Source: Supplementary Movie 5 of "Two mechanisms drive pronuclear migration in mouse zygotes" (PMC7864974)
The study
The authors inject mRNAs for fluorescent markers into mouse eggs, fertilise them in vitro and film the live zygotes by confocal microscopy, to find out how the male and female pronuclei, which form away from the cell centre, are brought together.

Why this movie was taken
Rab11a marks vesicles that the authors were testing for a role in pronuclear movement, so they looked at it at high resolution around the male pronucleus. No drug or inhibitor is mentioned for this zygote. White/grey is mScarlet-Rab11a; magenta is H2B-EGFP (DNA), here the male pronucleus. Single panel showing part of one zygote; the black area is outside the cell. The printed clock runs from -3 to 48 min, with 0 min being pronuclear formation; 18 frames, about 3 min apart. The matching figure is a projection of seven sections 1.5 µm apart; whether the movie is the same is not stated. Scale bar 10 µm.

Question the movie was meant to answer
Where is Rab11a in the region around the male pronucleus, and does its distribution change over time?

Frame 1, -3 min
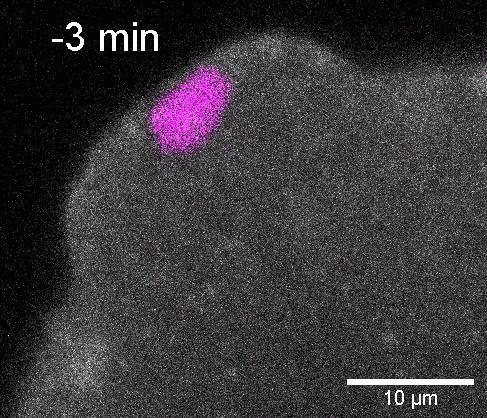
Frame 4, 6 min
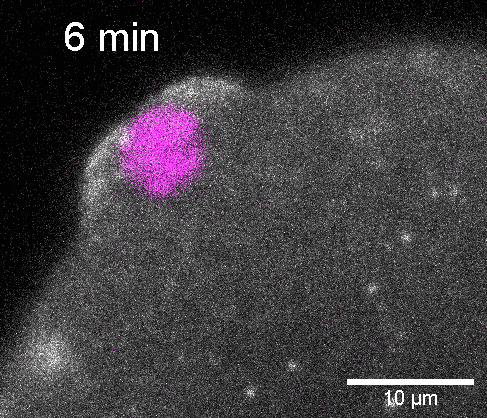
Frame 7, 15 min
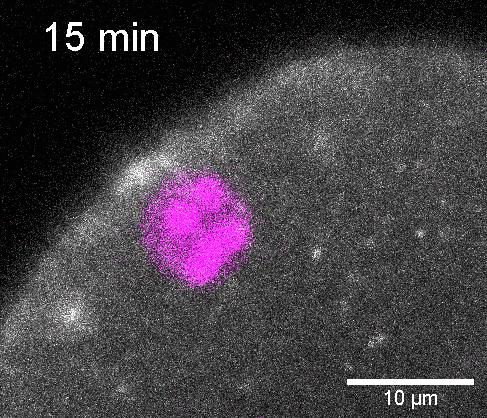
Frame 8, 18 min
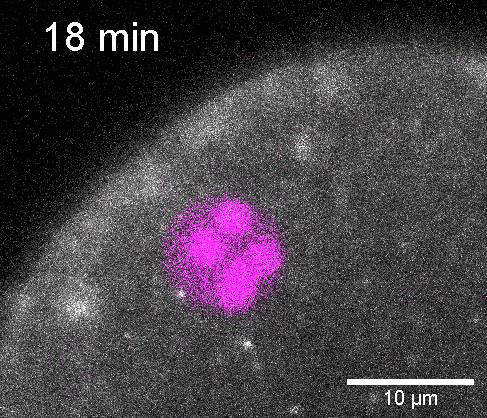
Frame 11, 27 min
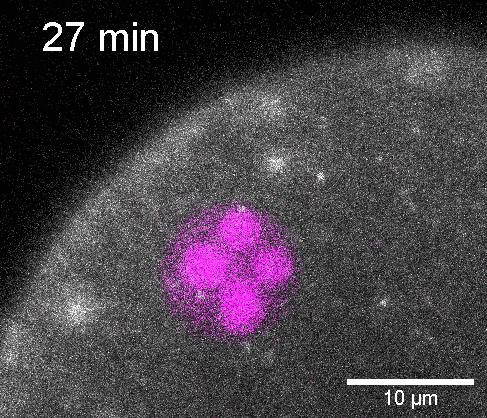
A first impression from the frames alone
Rab11a spots appear in two bursts about 30 min apart, each just before a mechanical change. Seen: bright compact mScarlet-Rab11a spots are almost absent at -3 min, plentiful at 0 min and sparser at 3 min. They are few at 27 min, number about a dozen or more at 30 min and are mostly gone by 33 to 36 min. A simple focus change explains this poorly, because the H2B-EGFP body and the persistent cortical cluster look similar before and during each burst. The first burst comes before Rab11a enrichment and narrowing of the cone; the second comes before the 30-36 min shift and turn. Inference: the cell may release or assemble Rab11a vesicles in brief pulses, or a flow may sweep a deeper vesicle population through the imaged slab. In mouse eggs, sperm-triggered calcium transients come with cytoplasmic pulses and could drive such bursts. They usually end near pronuclear formation, so they would fit 0 min better than 30 min. With two events and 3 min sampling, the link to movement is only suggestive.

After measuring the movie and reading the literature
Rab11a spots surge twice in one egg
In one fertilised mouse egg, bright Rab11a spots were two or more times as numerous in two of 18 frames, at 0 and 30 minutes; the bump over the sperm DNA also flattened for one frame at 0 minutes, but whether vesicles formed, flowed in or simply entered the imaged plane is untested.

What could not be tested comes first. The movie offers no separate sections, no calcium signal and no second egg with labelled Rab11a, and its cytoplasm cannot be tracked at 3 min steps. The cause of the surges therefore stays open.

What is seen is firm but small: one zygote, two of 18 frames. A mouse egg that has just been fertilised carries the sperm DNA in a surface bump, the fertilization cone. Bright Rab11a spots, presumably vesicles, number 18 at 0 min and 20 at 30 min, against 0-9 in the other sixteen frames. Dark-peak controls stay low, and artificial spots of similar brightness are recovered in quiet frames, though fainter ones are often missed. Mean brightness does not step.

The claim that each surge comes before a mechanical change is not upheld. At 0 min the cone is missing from the outline in the very same frame and is back at 3 min; the concave area beside it goes 5034, 934, 2834, 3962 px. At 30 min the outline does not change. The pronucleus and a cortical cluster move about 1 um from 27 to 30 min, but other steps without a surge are as large.

A change of optical plane would hide the cone and bring in other vesicles. For it: the wider outline, a larger cluster-to-edge distance and poorer pattern matching around both surges. Against it: the nuclear signal does not dip at either surge, yet it dips at 33-36 min when spots are falling. In a different zygote in brightfield, the cone notch also becomes shallow at 0 min and deepens at 3 min; the Spire2 zygote does not show this. So transient flattening is seen in two of three zygotes able to show it.

Mouse zygotes are reported to make actin-dependent movements with calcium transients, which end around pronuclear formation. That would suit 0 min, but not 30 min. I put existing vesicles carried into the slab at 42%, a plane change or rotation at 33%, and true pulsed assembly or clustering at 20%.

Fig. 4a shows the 0 min spots and the missing cone, and the passages read mention neither; it ends before 30 min. Supplementary Figs 2 and 4 were not available. Searches found no report of Rab11a bursts in zygotes. The deciding check is to count spots through the full 20 um stacks at -3, 0, 27, 30 and 33 min.

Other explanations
(1) Change of optical plane, cell rotation or stage shift, or a different choice of projected sections, about 33%. For: one-frame wider outline, larger cluster-to-edge distance and poorer pattern match around the surges; a 20 um subvolume was taken, while the matching figure projects seven sections. Against: no H2B dip and steady DNA area at the surges; at 33-36 min H2B falls and the nucleus turns while spots decline; decay over 2-3 frames; cone smoothing also in Movie 4. H2B is a weak guard against a shift of a few micrometres. (2) True pulsed formation, clustering or Rab11a recruitment, about 20%. For: abrupt onset, slower decay, unchanged mean brightness. Against: no spot followed as it forms, 3 min sampling, one cell, two events. (3) Noise, detector or display artefact, about 3%: rejected by checks. (4) Surges cause the later movement: not supported; the order is simultaneous at 0 min and unclear at 30 min.

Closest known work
Nearest opened: PMC7864974, same experiment and evidently same zygote; reports cone Rab11a enrichment, progressive cone flattening and overall vesicle decline. Left as new: two short surges in spot number, and a one-frame cone flattening with return, in the movie but not in the passages read. PMC3334266 (opened, passages): Ca2+ transients coincide with cytoplasmic movements in human oocytes; cites mouse work (Ajduk 2011, Deguchi 2000) on actin-dependent movements influenced by sperm and cone. Same: brief Ca2+-linked mechanical pulses. Differs: no Rab11a or vesicle counts. Ajduk 2011 itself could not be opened (a guessed id failed); that it describes pulsation of the cone is from memory, and if so the flattening is known. PMC4058113 (opened, passages): oscillations stop at pronuclear formation; fits 0 min, not 30 min. PMC8713988 (abstract only): zygote shape cycles.

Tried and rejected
First peak count was swamped by pixel noise (about 400 per frame); replaced by a wider filter. First injection test was below threshold; repeated. Noise statistics and nuclear exclusion (core/ring 0.65-0.80) did not settle single section versus projection. Interior tracking failed. The 27-30 min displacement was considered as a mechanical partner of the second surge and dropped, because other steps are as large. Movie 6 Spire2 counts show no surge, but its marker and crop make it a weak negative. Movie 7 frame differences have no standout pulse and it starts too late.

